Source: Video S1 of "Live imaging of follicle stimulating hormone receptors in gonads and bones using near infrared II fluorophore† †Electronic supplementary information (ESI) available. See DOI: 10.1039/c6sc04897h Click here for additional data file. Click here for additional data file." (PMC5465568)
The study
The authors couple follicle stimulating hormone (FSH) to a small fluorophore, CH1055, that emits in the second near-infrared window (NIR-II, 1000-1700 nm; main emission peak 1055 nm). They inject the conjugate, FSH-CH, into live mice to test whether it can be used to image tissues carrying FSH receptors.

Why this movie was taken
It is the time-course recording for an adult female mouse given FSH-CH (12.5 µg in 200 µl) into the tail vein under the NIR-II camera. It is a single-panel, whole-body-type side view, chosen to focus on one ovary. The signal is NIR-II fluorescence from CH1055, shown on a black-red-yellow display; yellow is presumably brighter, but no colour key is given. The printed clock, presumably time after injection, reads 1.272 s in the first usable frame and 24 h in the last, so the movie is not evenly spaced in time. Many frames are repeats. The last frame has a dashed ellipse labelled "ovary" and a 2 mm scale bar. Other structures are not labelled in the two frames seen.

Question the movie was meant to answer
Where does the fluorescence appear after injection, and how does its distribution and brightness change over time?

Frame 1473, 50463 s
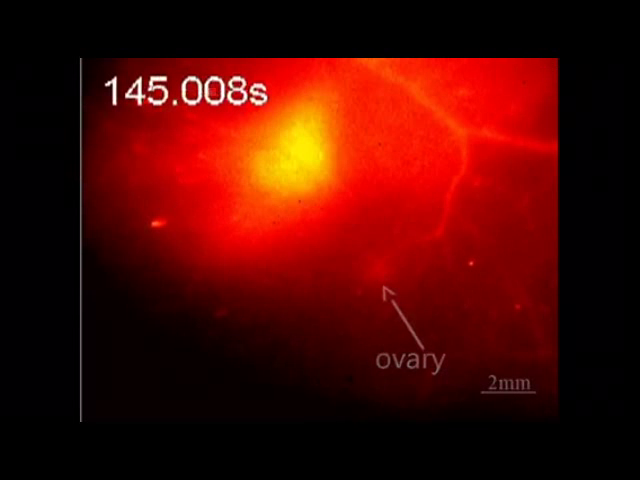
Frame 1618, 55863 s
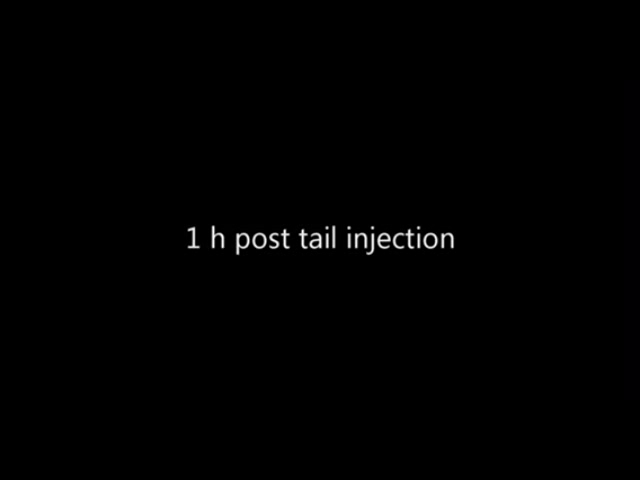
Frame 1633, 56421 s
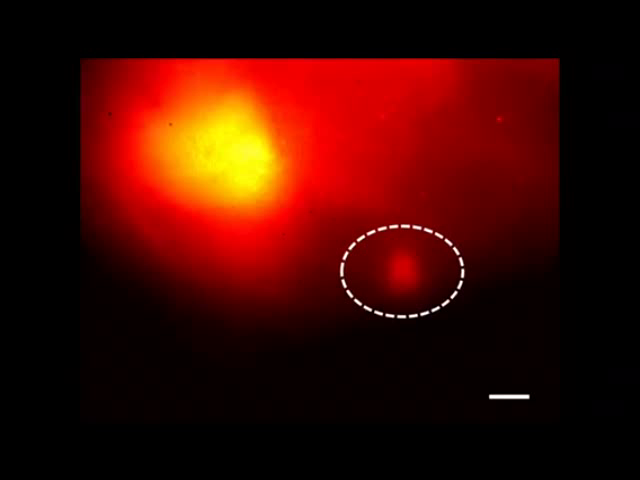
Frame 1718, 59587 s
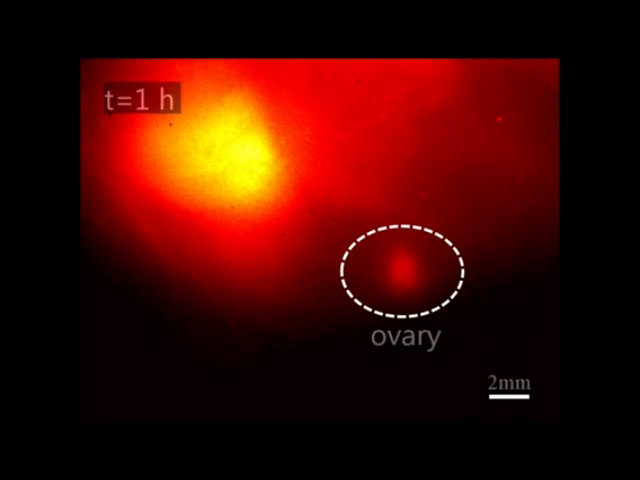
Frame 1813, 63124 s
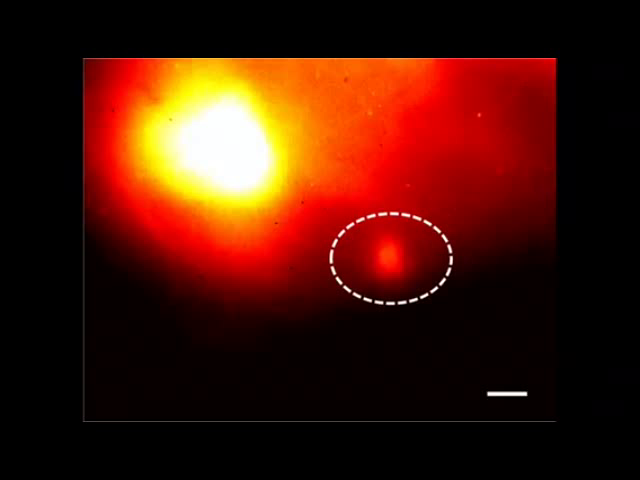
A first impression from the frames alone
Kidney-to-ovary distance roughly doubles between the first minutes and 1 h. Seen, estimated from the printed bars: the labelled ovarian patch at 145 s lies about 5 mm from the kidney peak, but the circled spot at 1 h and 2 h lies about 10 mm away. The gap from the kidney's near edge grows in similar proportion. The 2 mm bar is drawn shorter in the late views, but even uncalibrated the separation grows about 1.4-fold. At 6 h and in the later picture it is about 7 to 8 mm. Inference: the animal was re-posed and the mobile ovary shifted, or a scale bar is wrong, or the early patch and the later spot are different structures. If different, the early perfusion signal and late retention cannot be joined into one ovarian time course.

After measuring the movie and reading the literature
Mouse re-posing and clashing scale bars
In one mouse the ovary seems to move almost twice as far from the kidney between two minutes and one hour, but the pictures themselves show only about a one-third increase, gone by 6 hours; the rest comes from a shorter scale bar that disagrees with the paper's own figure, and the animal lies differently after the cut.

Three things cannot be tested here: the true magnification of each session, whether the early patch and the late spot are one organ, and whether one mouse was used. There is one movie and no recording between 145 s and 1 h.

In this movie the kidney glows within a minute of injection and a faint patch labelled ovary appears at the end of a vessel branch behind it. The first reader saw that at 1 h the circled ovary lies about twice as far from the kidney.

The shift is real but smaller. In 83 of 84 live frames the kidney-ovary distance is 93-103 sensor pixels, and none reaches 130; the exception is a failed fit in a fade. It is 133 at 1 h and 136 at 2 h, but 107 at 6 h and 95 at 12 h. So 2 of 4 late views show a 1.35-fold increase and 2 do not.

The rest of the 'doubling' is the scale bar: 55 pixels live, 40-41 later, for the same 2 mm. With printed bars the distance rises 1.8-fold. Fig 2A prints the same fields with one 5 mm bar that fits the live bar within 5% and not the late one. Sensor spots show that neither the live nor the 2 h view was digitally zoomed. A lens change remains possible, as magnification was tunable. Spot size points both ways: larger in pixels later, which argues against zooming out, but nearer true ovary size with the late bar.

The remaining change fits a new pose. A search over shift, rotation and scale aligns live with live and 1 h with 2 h, but live with 1-2 h fails in 3 of 3 pairs, at the level of the unrelated 1 h-6 h pair. The kidney-ovary direction also turns by about 20 degrees. These show that the view changed; that pose caused the spacing change is inferred, and changing dye pattern or another animal could also defeat the alignment. The kidney glow is a poor landmark, a straight-edged triangle and not a whole kidney.

Whether patch and spot are the same ovary stays open. Position below the kidney agrees with ultrasound anatomy, and the ovary can be moved on its fat pad. The reader's caution about joining early perfusion to late retention is fair but unproved.

The movie's 24 h view is also the 12 h image repeated (correlation 0.99), while Fig 2A has a different 24 h image. The result is a positioning and presentation effect, useful only as a caution about distances in this movie.

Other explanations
1. True lens change, movie bars right, real projected change 1.8x (~25%; compatible with re-posing). For: tunable 1x-12.5x optics; a separate bar was drawn; late scale gives a spot (FWHM ~1.6 mm) nearer an excised ovary of 1.65 x 2.5 mm. Against: single bar in Fig 2A and in the graphical abstract; the spot gets larger, not smaller, in pixels (about 16 to 21 px by fit, 20-21 to 23 px by radial profile).
2. Bars effectively inverted, late views ~1.34x more magnified, distance unchanged (~10%). For: distance ratio equals bar ratio; fitted spot size grew ~1.3x. Against: radial size grew only ~1.1x; 6 and 12 h would become shorter than live; no coherent zoom found.
3. Early patch and late spot are different structures (~20-25%). For: no link across the cut and no matched mark. Against: the early patch is a compact blob at the end of a vessel branch, caudal to the kidney, where an ovary belongs. Similar apparent size is weak evidence because size depends on method and scale.
4. A different mouse after the cut (~15%): n = 3 in Fig 2B; untested.
5. The kidney peak is not a fixed point (contributes, ~60%): live glow is a straight-edged triangle, broader at 1 h. Between 1 h and 2 h the spacing rose 2% while the best image scale was 5% smaller (5% grid), so the landmark is uncertain by several per cent.
6. Breathing or noise: excluded for 1-2 h (0 of 84 live frames reach 130 px).

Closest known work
Nearest opened: PMC6298912 (passages opened): ultrasound places BALB/c ovaries below and lateral to the lower kidney pole, 1-2.5 mm across, mice prone. Same anatomy and strain; does not measure spacing against pose. 
PMC4513547 (passages opened): ovary and fat pad pulled out and glued in a window to isolate it from breathing; shows it can be moved, no spacing measured.
PMC5465568 (source, opened): same images, spacing and bars not discussed.
PMC10164931 (abstract only): breathing displaces abdominal organs.
What is left: only a note that the bars and pose in this movie and its figure do not agree; not biology. In 8 searches I found no paper that comments on it.

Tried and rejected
- First tracker locked onto clock digits and arrow head; overlays masked and refitted.
- Automated dark-pixel matching was swamped by label edges; replaced by five named spots, informative only for live and 2 h.
- Recovering live-to-1 h magnification by image registration: controls passed, target pairs gave no consistent answer.
- Gaussian size fits failed at 6 and 12 h; kidney-edge gap there was the drawn ellipse.
- Skin specks as a ruler: none matched by eye across the cut.
- Kidney size as a ruler: only part glows, and the search gave no mouse value.

